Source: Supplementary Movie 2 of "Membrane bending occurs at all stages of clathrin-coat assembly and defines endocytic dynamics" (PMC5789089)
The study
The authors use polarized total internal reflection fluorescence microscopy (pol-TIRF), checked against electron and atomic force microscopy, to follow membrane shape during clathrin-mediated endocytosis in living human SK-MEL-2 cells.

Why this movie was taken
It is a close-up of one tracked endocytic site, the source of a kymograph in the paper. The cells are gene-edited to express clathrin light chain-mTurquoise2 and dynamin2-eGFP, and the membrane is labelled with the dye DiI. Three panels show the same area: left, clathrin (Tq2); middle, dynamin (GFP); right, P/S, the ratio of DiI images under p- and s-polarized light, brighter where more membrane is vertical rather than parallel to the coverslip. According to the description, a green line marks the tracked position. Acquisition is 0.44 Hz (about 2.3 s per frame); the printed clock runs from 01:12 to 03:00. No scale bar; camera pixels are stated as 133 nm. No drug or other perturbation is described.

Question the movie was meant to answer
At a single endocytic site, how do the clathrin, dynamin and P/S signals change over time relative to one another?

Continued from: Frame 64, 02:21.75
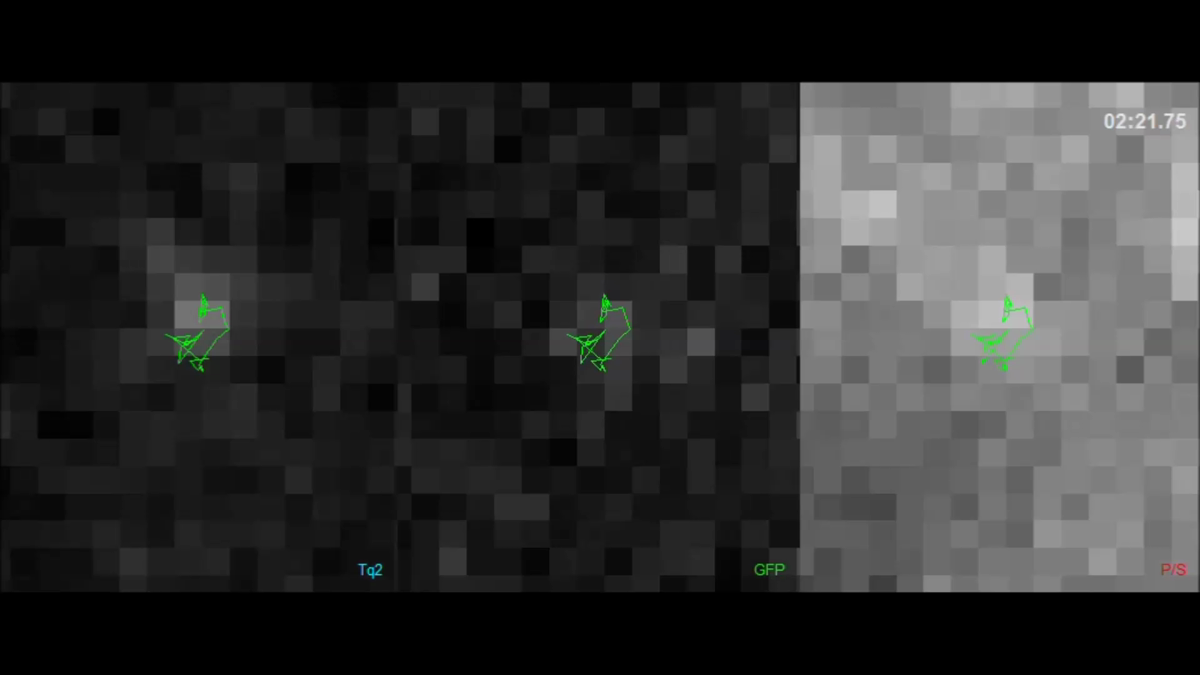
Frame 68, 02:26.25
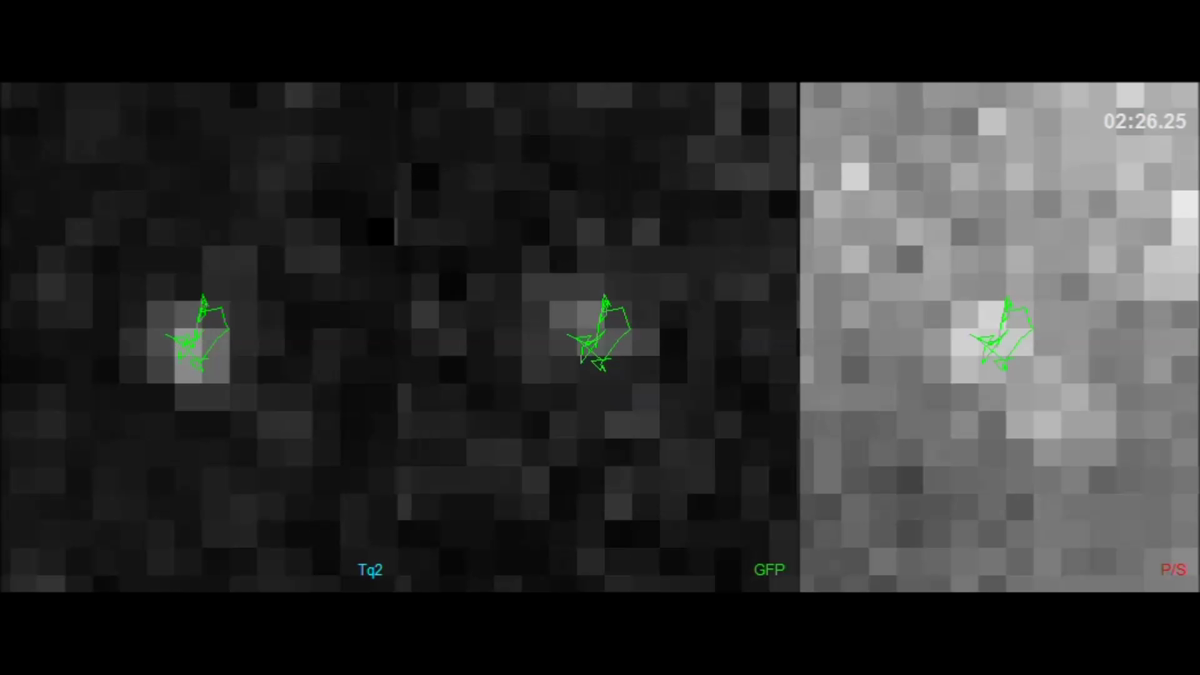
The tracked pit is probably entering its late stage, with a recovered coat, some bend regained and dynamin gathering at the same place. Clathrin regains a compact spot at 02:24.00 and at 02:26.25 is as bright as at any earlier time, so the dimming in the last note was a fluctuation rather than the start of uncoating.

P/S sharpens at 02:24.00, then stays high over more pixels at 02:26.25. Because several adjoining pixels rise over two frames, somewhat more vertical membrane is likelier than noise, although the site stands out only about two thirds as strongly as at 02:06.00. A weaker P/S extension to one side has no matching clathrin and may be unrelated membrane relief.

Dynamin is faint at 02:24.00 but forms a coherent cluster over the coat at 02:26.25, clearer than the surrounding flicker. It may be starting to assemble on a narrowing neck, well after bending began, but the cluster at 02:17.25 weakened within a frame, so persistence is the test. Nothing yet indicates scission.

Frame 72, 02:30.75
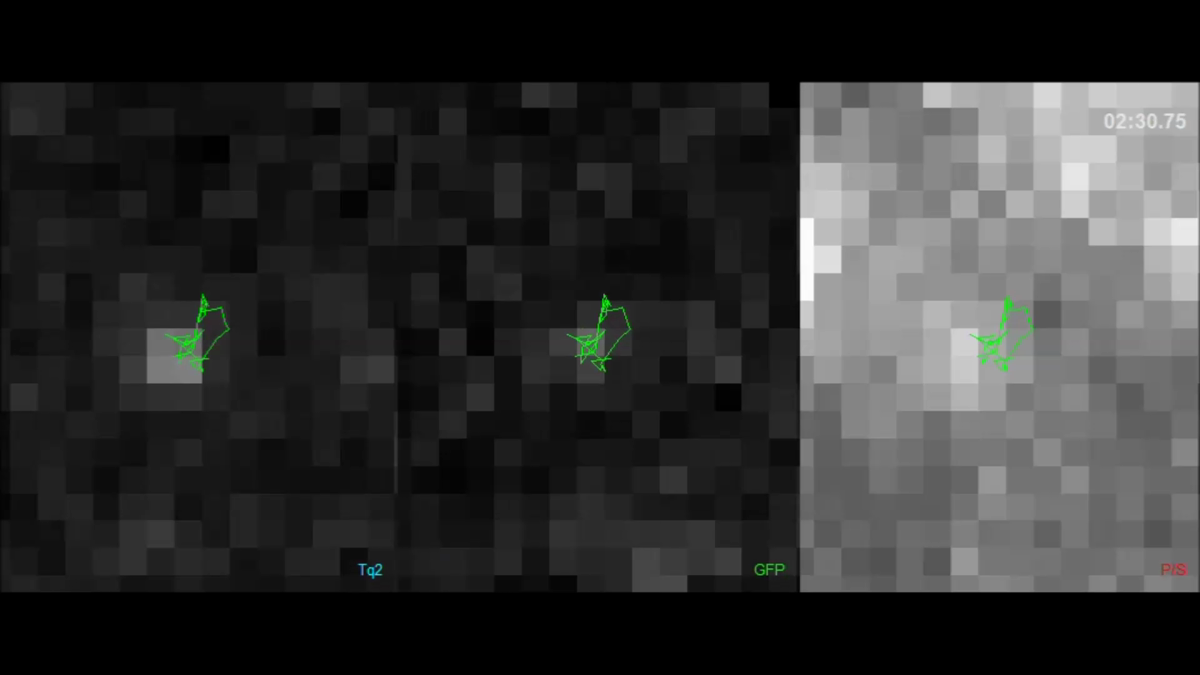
Dynamin probably engages the tracked pit more firmly than before, then largely lets go without clear evidence that the vesicle has been cut free. The cluster from the last note persists and sharpens into a brighter, compact focus at 02:28.50, still within about a pixel of the coat, before falling to a faint remnant at 02:30.75. Lasting two time points makes real recruitment likelier, perhaps a partial collar on a narrowing neck, but the rapid loss argues against a stable one.

Clathrin dims as dynamin peaks, then regains a compact spot at 02:30.75, weaker than at 02:26.25. P/S softens from its earlier high but stays locally raised, and it shifts by about a pixel in the same direction as the coat, supporting one curved, coated structure. Dynamin release from an unsevered pit fits best. Scission with the coated vesicle still held near the membrane remains possible, and loss of both clathrin and P/S would favour it.

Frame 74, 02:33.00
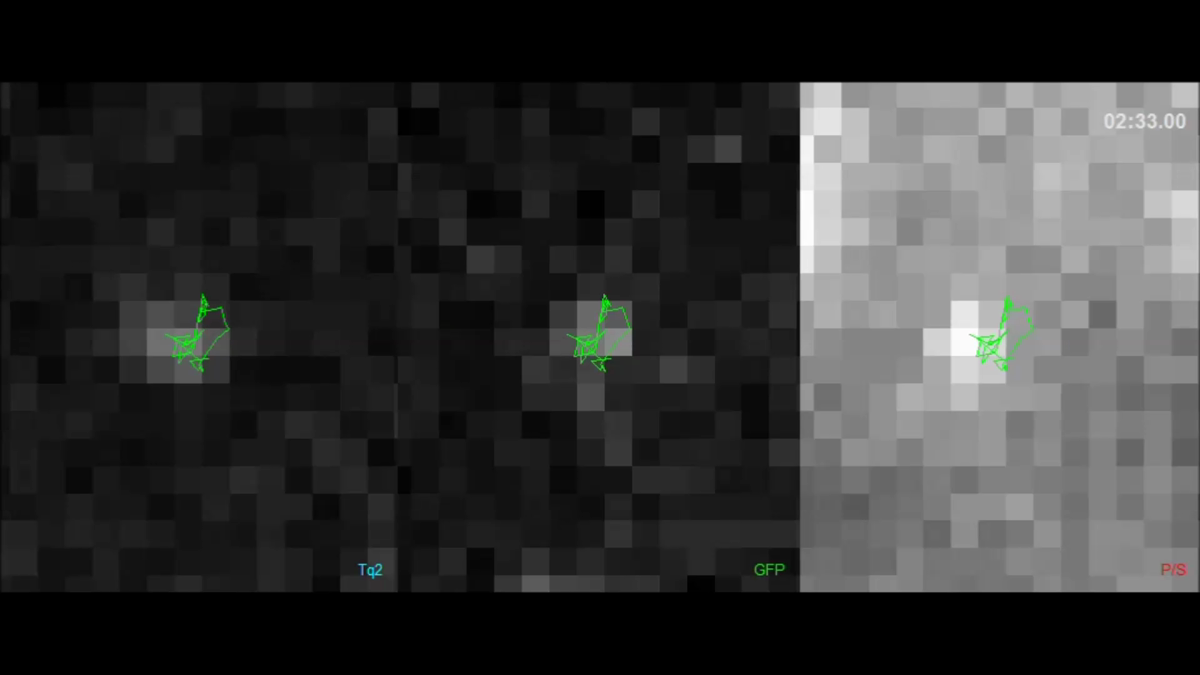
The tracked pit is still attached and probably strongly curved, and dynamin is gathering on it again. P/S rises sharply over the site, with several adjoining pixels now well above the surrounding membrane. That membrane reads only slightly higher overall, so most of the rise is local, as steeper or more extensive walls on a deep, necked bud would produce. Dynamin returns from its faint remnant as a cluster several pixels wide that overlaps the coat, its brightest point a pixel or two to one side. This makes scission at the previous drop less likely and fits dynamin exchanging on a neck before a stable collar forms, as seen before scission in other work.

Clathrin loses its compact peak and spreads into a dimmer patch, as it has before without being lost. With P/S this high, a fluctuation or a coat lifted slightly deeper into the evanescent field is likelier than uncoating. Whether dynamin now persists is the test.

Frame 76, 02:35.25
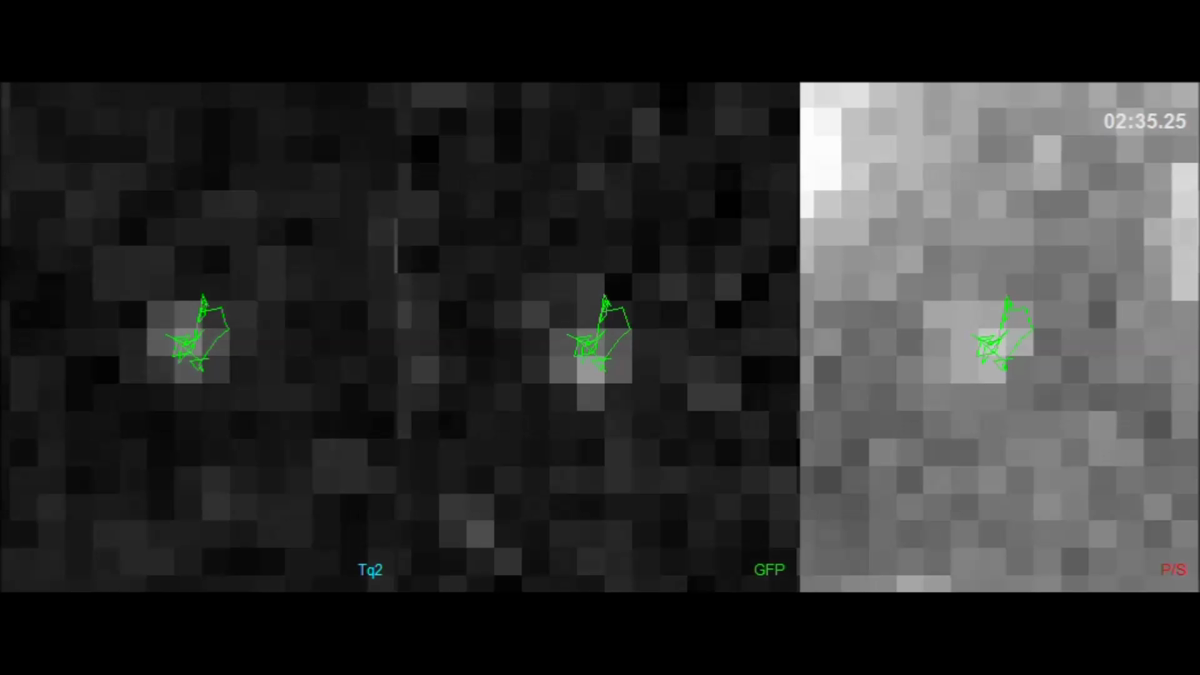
Dynamin is now holding on the tracked pit, which probably remains attached and curved. Its cluster persists from 02:33.00 and becomes slightly more compact, with its brightest pixels within about a pixel of the coat and clearer than the flicker elsewhere. That passes the persistence test for one more time point. More dynamin may be assembling around a narrowing neck, but an earlier focus also lasted two frames before fading, so a stable collar is not yet established.

Clathrin draws back into a more compact spot, making the previous spreading another fluctuation rather than uncoating. P/S loses its sharp peak but stays raised over several pixels around the coat. The surrounding membrane also reads lower, so only part of the drop is local, and I probably gave the single-frame peak at 02:33.00 too much weight as evidence of a deep, necked bud. Some relaxation of the bud is possible, but retained coat, dynamin and P/S together give no sign of completed scission.

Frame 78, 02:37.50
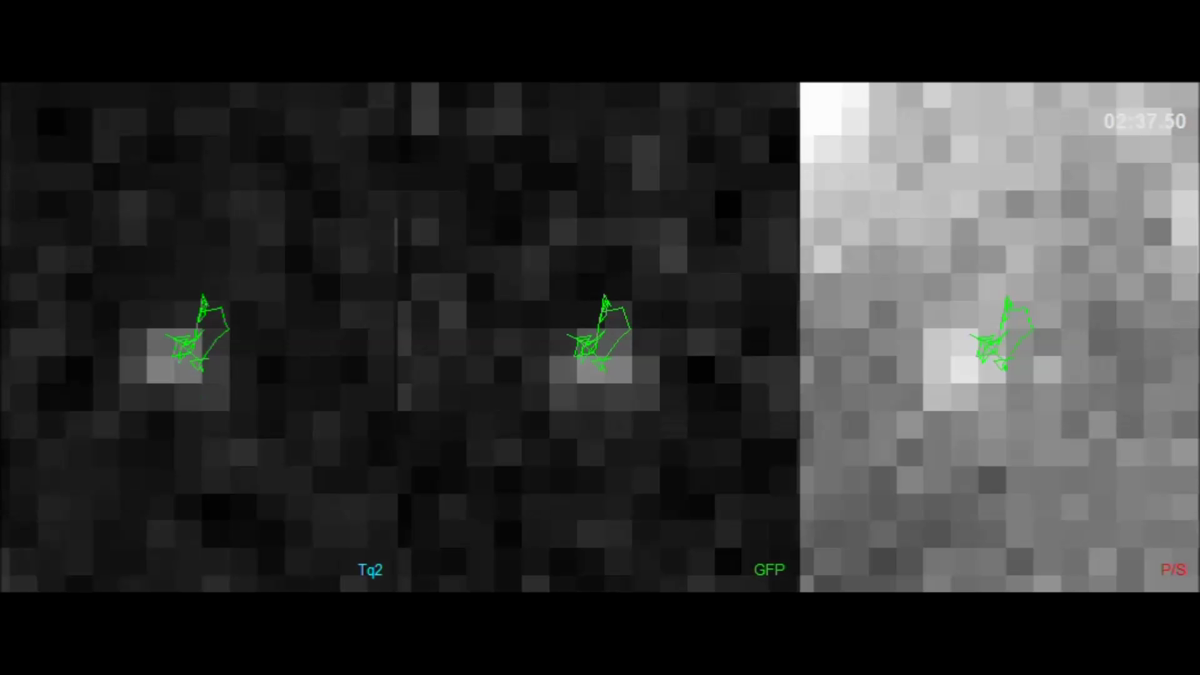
Dynamin is settling on the tracked pit, whose membrane is probably again steeply curved. Its cluster has now lasted three consecutive time points, longer than any earlier clear visit, and at 02:37.50 it is a compact core with a dimmer fringe overlapping the coat. Sustained assembly around a narrowing neck is therefore more likely than another brief visit, though about 4.5 s of persistence does not prove a complete collar.

P/S rises strongly over a compact group of pixels coinciding with the clathrin spot. Part of the surrounding membrane also reads higher, but the site stands out more than it did a frame ago, so much of the gain is local. This recurrence makes lasting relaxation of the bud unlikely and partly restores the deep-bud reading I discounted after 02:33.00. The dynamin peak lies about a pixel from the P/S peak, within the site's usual wander.

Clathrin stays compact and about as bright as before, so coat, steep membrane and dynamin coexist, with no sign of scission or uncoating.

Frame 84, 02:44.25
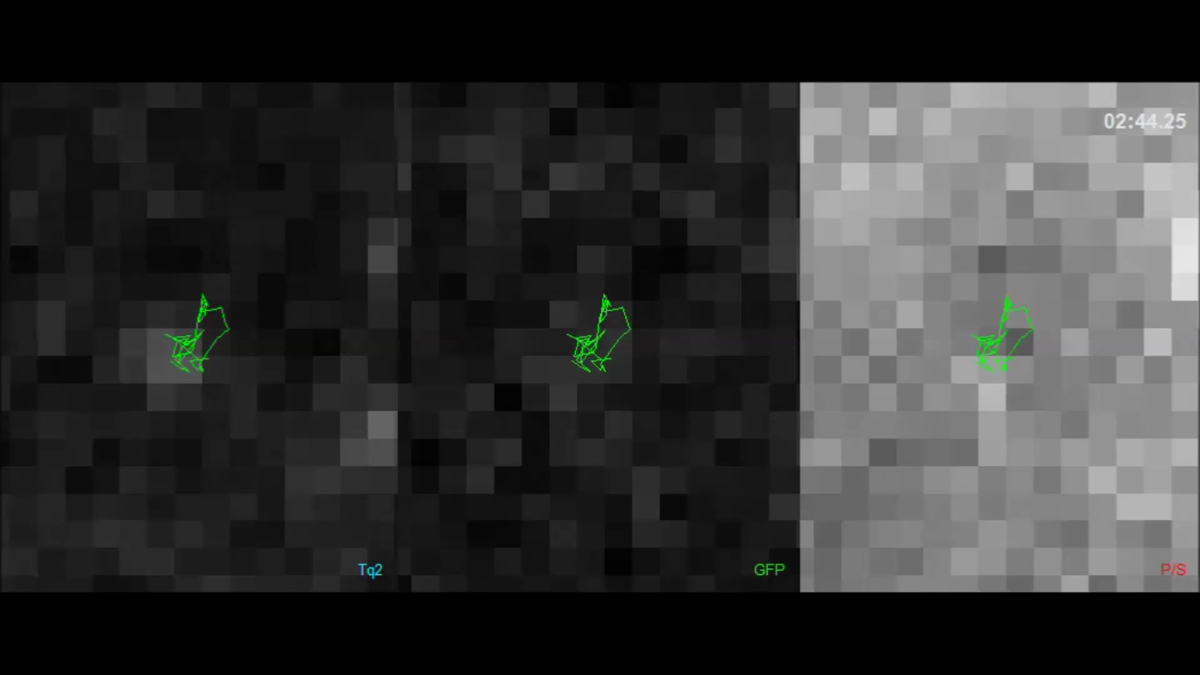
The tracked pit is probably completing scission, losing dynamin and much of its coat together, with the curved-membrane signal fading a step later. Dynamin still forms a clear focus at 02:39.75, its fourth consecutive time point, and clathrin there reaches about its highest level so far. Both then drop by roughly half at 02:42.00, and by 02:44.25 dynamin is near noise while clathrin is only a weak, spread patch. P/S softens from its 02:37.50 peak but stays locally raised through 02:42.00, then shrinks to a pixel or two barely above the surrounding membrane.

Unlike the earlier dynamin losses, this one follows several seconds of sustained binding at peak clathrin and is accompanied by falling clathrin and P/S. A severed vesicle moving inward and beginning to uncoat would explain that. Because the coat is not fully gone and has dimmed and recovered before, dynamin release with the bud flattening remains possible; continued absence of all three signals would strengthen scission.

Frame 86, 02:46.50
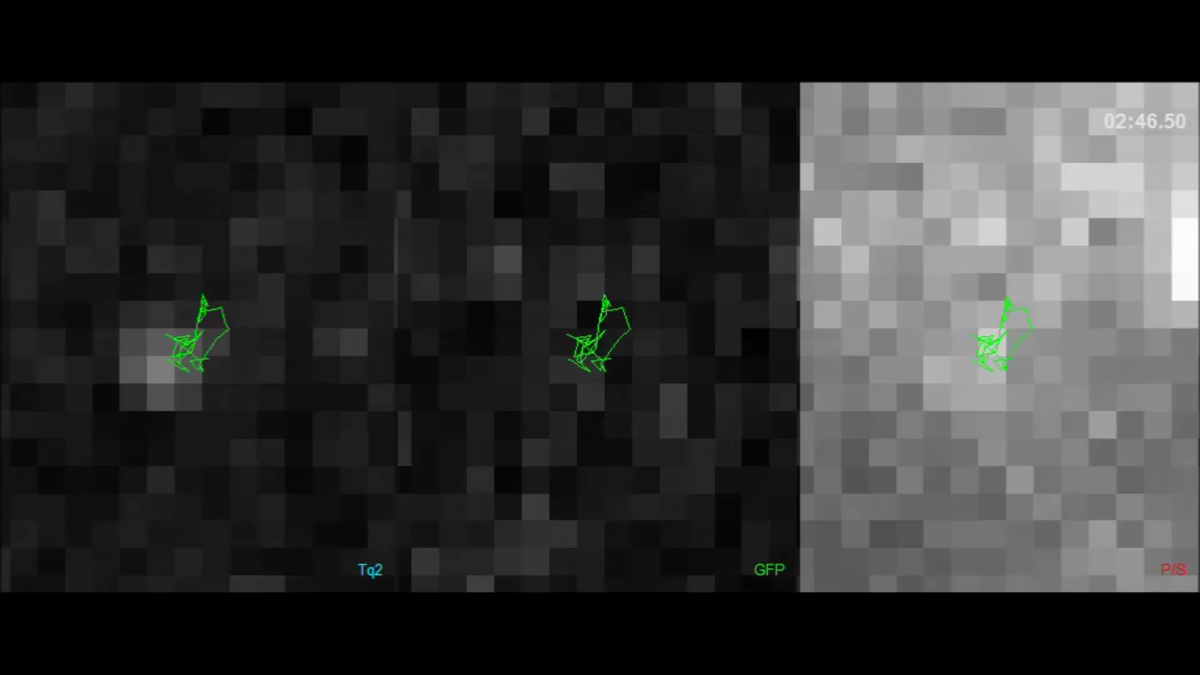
The tracked site has not finished after all: its clathrin coat is still at the membrane, and the membrane there is probably still bent, but dynamin has not returned. Clathrin recovers from the weak patch of 02:44.25 into a clear cluster of several pixels in the same place, so the completed scission and uncoating I favoured in the last note now look premature.

P/S rises again over a few pixels overlapping the coat. Nearby membrane on one side also reads higher, so only part of this gain is local, but the overlap with clathrin argues against the bud having flattened fully. Dynamin near the coat is no brighter than flicker elsewhere.

Dynamin release from an unsevered pit therefore regains ground. A cut vesicle that keeps its coat and lingers close to the membrane could give the same combination, as could a new coat assembling at the same spot, though one 2.3 s step makes that less likely.

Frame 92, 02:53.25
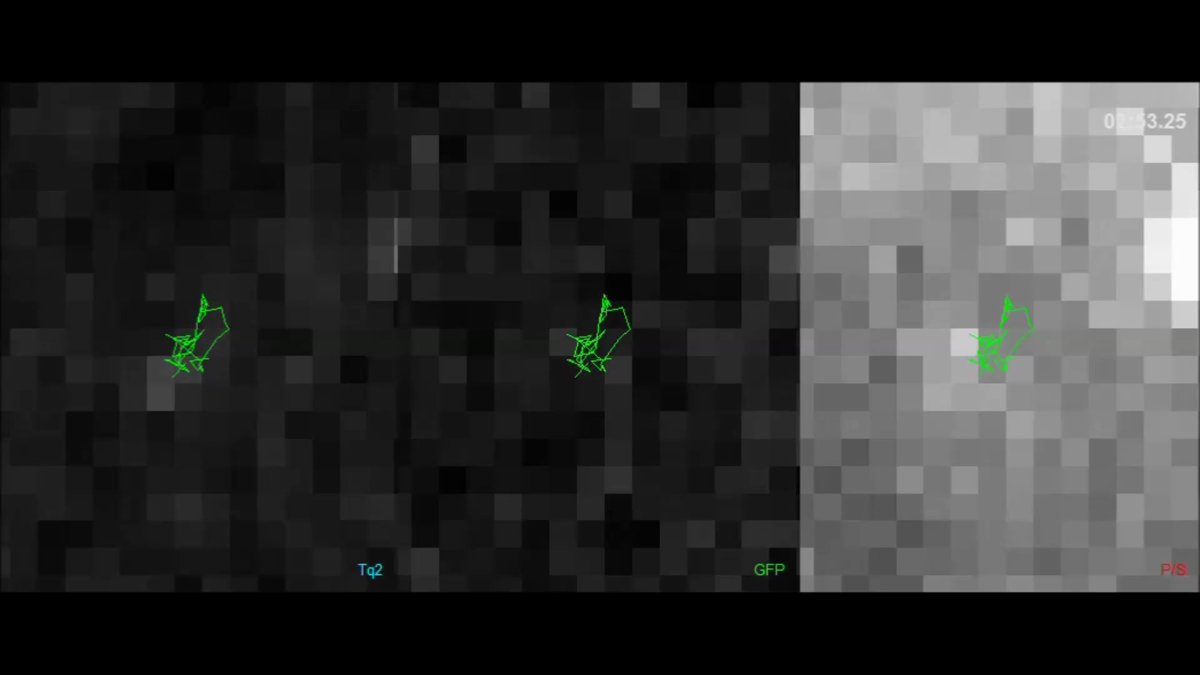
The tracked site is probably losing its coat gradually and unevenly, with some membrane curvature remaining and no renewed dynamin binding. Clathrin weakens to a diffuse patch at 02:48.75, recovers to a compact spot at 02:51.00, then falls to a pixel or two just above background at 02:53.25. Triskelia may be leaving, but the site has recovered from similar dips, so this last drop does not yet establish uncoating.

P/S nearly merges with its surroundings at 02:48.75 and is raised mainly in one pixel at 02:51.00. At 02:53.25 a small group beside the weak clathrin stands out again, partly because neighbouring membrane reads lower. That suggests residual bending, less than at the 02:37.50 peak.

Dynamin has now stayed at noise for about 9 s, so an imminent return to an unsevered neck looks less likely. A severed vesicle lingering near the membrane and an aborted pit slowly relaxing both remain possible.

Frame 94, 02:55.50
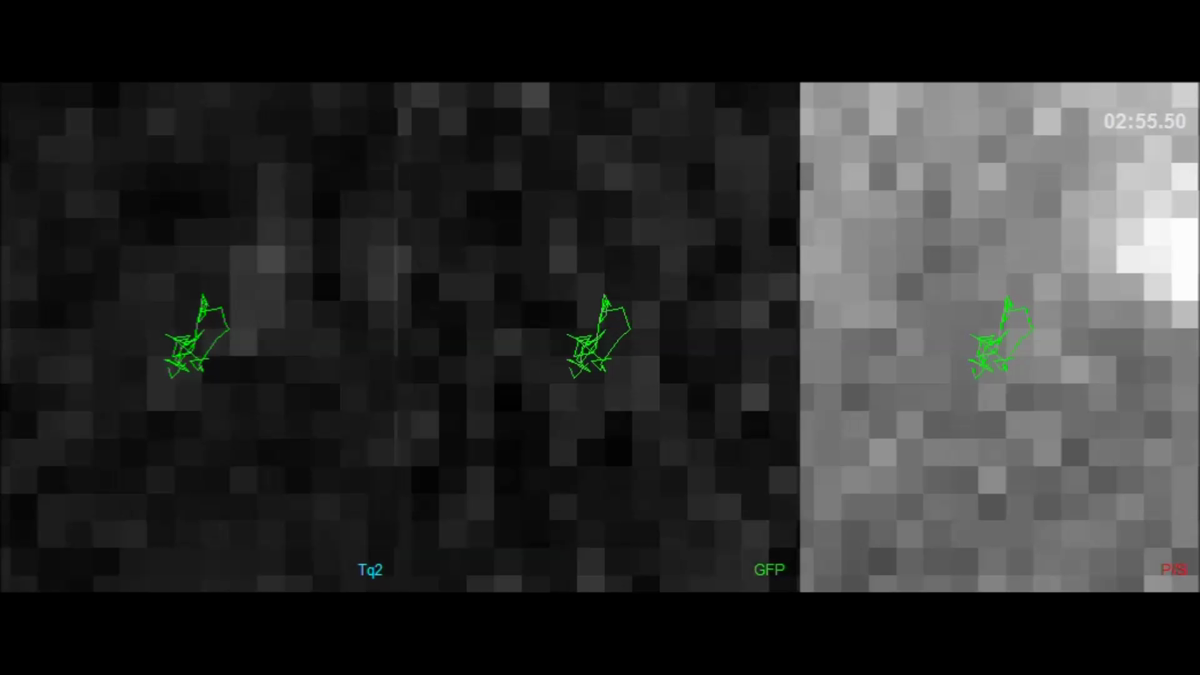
The tracked site has now probably lost both its coat and its bend, leaving membrane that resembles its flat surroundings. The last clathrin pixels fall into background, and the small P/S group beside them disappears in the same step, although neighbouring membrane reads little different. Dynamin remains at noise. This is the first time all three signals are missing together, so departure or dismantling is better supported than another coat fluctuation. Scission during the sustained dynamin binding before 02:42, followed by a vesicle that lingered near the membrane, would fit. An aborted pit that flattened would look the same, and a single frame could still reverse.

A faint clathrin smear lies a few pixels away, without a distinct P/S peak, so it is probably noise, though a drifting coated vesicle cannot be excluded.

Separately, strongly raised P/S at the crop edge spreads over more pixels. The wider recording of the same cell shows that it lies over a neighbouring coated site just beyond the edge. Dynamin there was strong at 02:48.75 and is near noise by 02:55.50, while clathrin has fallen to about two thirds. That neighbour is probably a late-stage site that has just lost its dynamin.

